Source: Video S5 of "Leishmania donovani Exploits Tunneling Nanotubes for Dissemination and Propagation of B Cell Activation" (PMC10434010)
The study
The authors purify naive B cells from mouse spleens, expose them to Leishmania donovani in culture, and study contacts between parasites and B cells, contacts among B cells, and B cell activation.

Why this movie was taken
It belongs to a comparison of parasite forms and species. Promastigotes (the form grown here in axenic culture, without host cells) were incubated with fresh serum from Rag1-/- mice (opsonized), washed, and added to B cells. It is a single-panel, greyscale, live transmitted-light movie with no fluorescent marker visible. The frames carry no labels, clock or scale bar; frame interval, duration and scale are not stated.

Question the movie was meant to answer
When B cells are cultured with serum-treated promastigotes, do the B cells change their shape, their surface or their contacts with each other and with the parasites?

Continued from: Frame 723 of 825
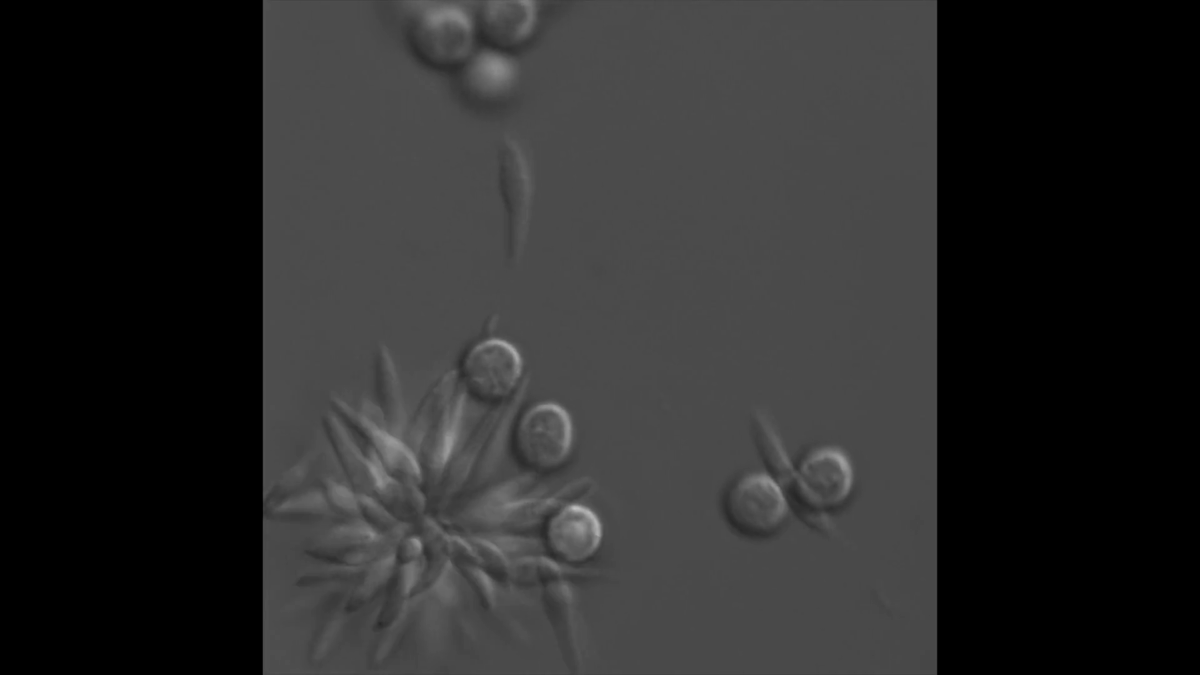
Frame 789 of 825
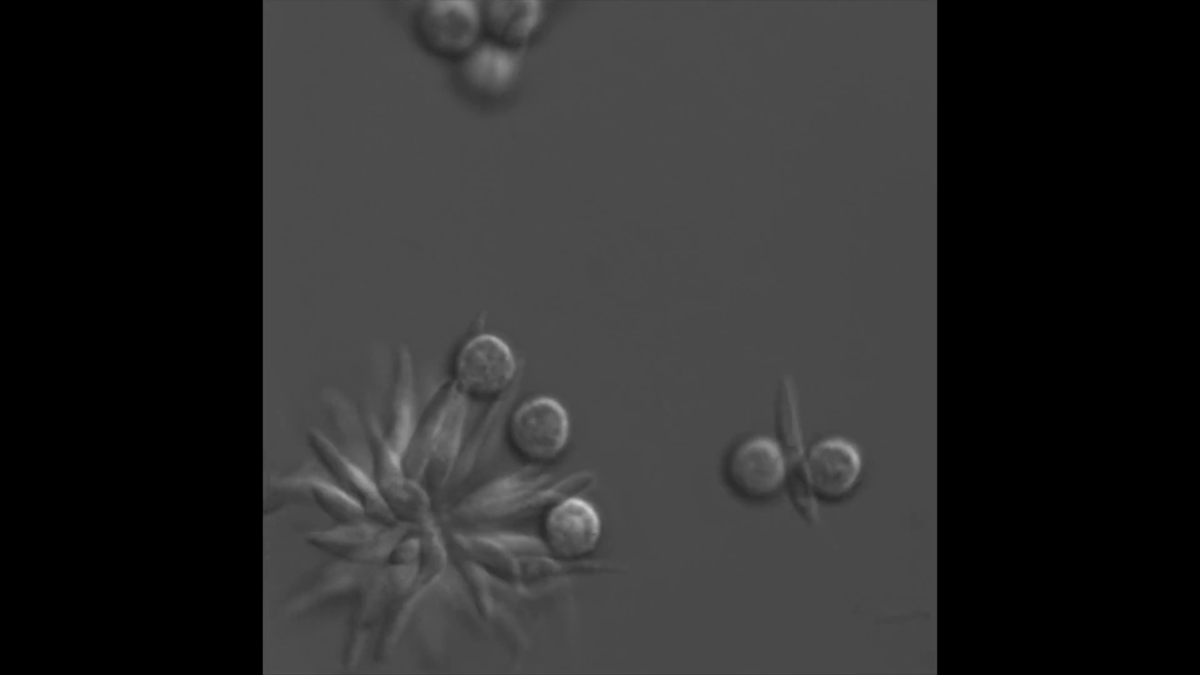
The promastigote near the B cell cluster closes the remaining gap and meets the B cells again. It hangs in place at first, then tilts, advances and overlaps the edge of the lowest cluster cell; by the end it has left the open space. Dark, narrow material now crosses the neighbouring cluster cell, so the parasite has probably moved onto or beneath these cells, though swimming out of focus is possible. Promastigotes are pulled forward by their flagellum, which favours a flagellum facing the cluster. A tether could have guided it, but free swimming also fits.

The upper rosette B cell keeps its outer filament, now about half a cell diameter long, after that parasite leaves, so my idea that it was this parasite's flagellum now looks wrong. A B cell process, another flagellum or the tip of a rosette parasite beneath the cell remains possible.

The middle B cell becomes nearly round again, weakening the case for lasting elongation. The separate pair rocks to a net 20-degree clockwise turn, spacing kept, with its parasite now aligned straight through the junction, supporting a single parasite. No B cell clearly ruffles.

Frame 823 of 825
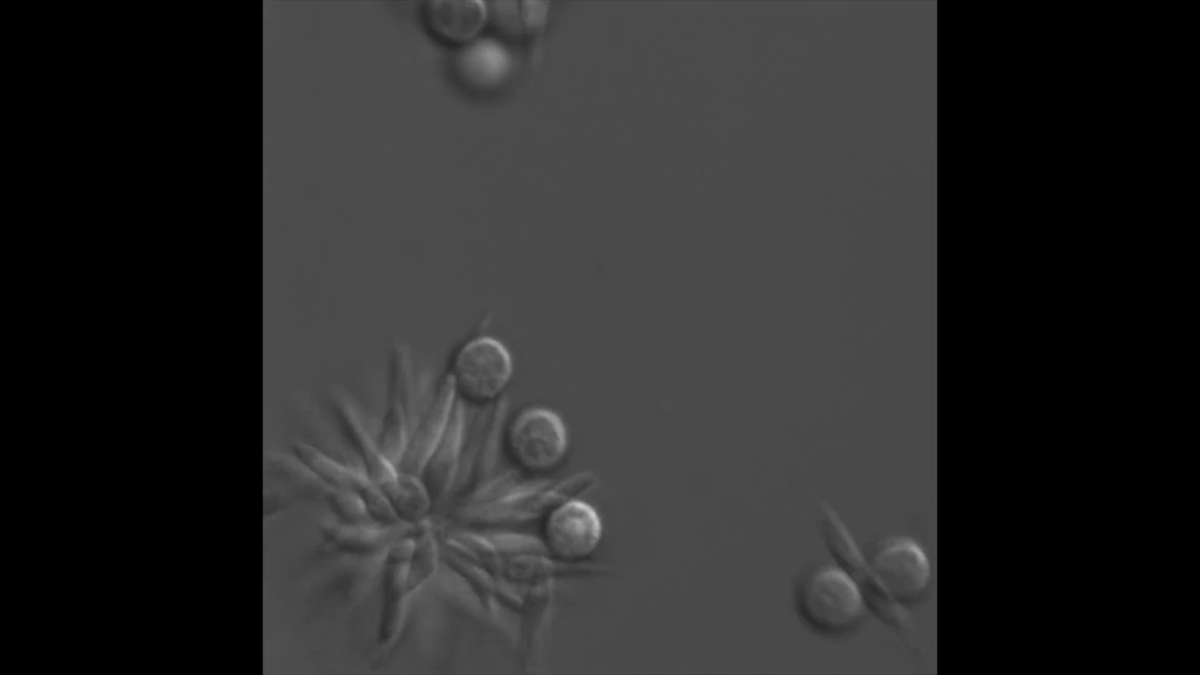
The promastigote gripped by the separate B cell pair now seems to be towing both cells. The group turns about 20 degrees counterclockwise while creeping a little over half a B cell diameter, then at the very end darts almost two B cell diameters away from the cluster. Both movements run almost along the parasite's long axis, toward the end with the faint extension, as expected of a parasite pulled by its flagellum. The rosette and cluster barely move, so bulk flow is less likely, though they may be better anchored. B cell spacing holds, so both adhesions withstand this pull. My earlier beating-or-flow choice now leans toward beating.

Slender, blurred material reappears alongside the cluster, supporting the idea that its parasite stayed there. At the rosette, a parasite tip stays at the upper B cell's margin while others re-angle, and the middle cell remains nearly round.

By the movie's end, B cells hold parasites and are carried by them, without clear ruffling, spreading or new B cell recruitment. Without a matched uncoated control here, this adhesion cannot be credited to complement.

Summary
Naive B cells and serum-treated Leishmania donovani promastigotes form contacts that withstand parasite movement, but the B cells show no clear activation response. At frame 1, B cells already touch a promastigote rosette, a separate pair already holds parasite material, and another B cell group is already clustered. The separate pair turns mostly clockwise, about 260 degrees net by frame 789, with spacing constant to within a few percent. By frame 561 the held material looks like one flexible promastigote. At frames 819–823 the trio darts almost two cell diameters along the parasite's axis, probably driven by its flagellum.

Rosette contacts are less durable. A parasite bridges the upper and middle B cells until about frame 447, but its tip has left the middle cell's edge by frame 451, although parasites still reach the upper cell. The middle cell is oval around frames 645–725, up to a quarter longer than wide, then nearly round again. A promastigote near the cluster, apparently leashed by its flagellum, touches the lowest B cell and rebounds around frame 143, then meets the cluster again by frame 789. C3 fragments binding CR1/CR2 could explain adhesion, but neither is visible here. In human blood, B cells do bind C3-opsonized promastigotes within minutes without internalizing them (PMC2903471).

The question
The movie answers partly. B cells make contacts with promastigotes that can last, best shown by the pair in frames 1, 155, 561 and 823, while the rosette bridge (frames 155 and 315) later opens. Two B cells share a parasite, but that arrangement predates the recording, and no new B cell joins the visible part of the cluster, which is cropped by the field edge. B cell shape stays essentially round, with no clear ruffling or spreading. The possible exceptions are the middle cell's temporary oval outline, which tilt could explain, and the upper rosette cell's lengthening filament (frames 477, 561 and 823). Without a matched uncoated control or known duration, neither a serum effect nor later activation can be judged.

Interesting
First, a living promastigote apparently tows two B cells. Shared adhesion is well supported; flagellar propulsion is probable, since Leishmania is pulled by its flagellum (PMC7595685). In another movie of the study, apparently of the same treatment, a B cell group holding a promastigote also moves while unattached B cells nearby stay put. Motile parasites might therefore carry B cells to new neighbours. Tracking labelled flagella, with immobilised parasites and tracer beads to measure flow, would test this.

Second, the upper rosette B cell carries a fine filament from about frame 465. It lengthens from about a third to half a cell diameter and stays after the nearby promastigote leaves. It may be a growing B cell process, which would be an early membrane response, an attached flagellum, or the tip of a rosette parasite sliding out from beneath the cell. I am unsure which; membrane dye, actin label and a flagellar marker would separate them.

Third, a rounded body smaller than the B cells sits near the rosette centre throughout, while neighbouring promastigotes keep moving. It could be a complement-damaged or rounded parasite, meaning serum affects parasites unevenly; this is a guess. Viability dye with C3 and membrane-attack-complex staining, compared with heat-inactivated serum, would test it.

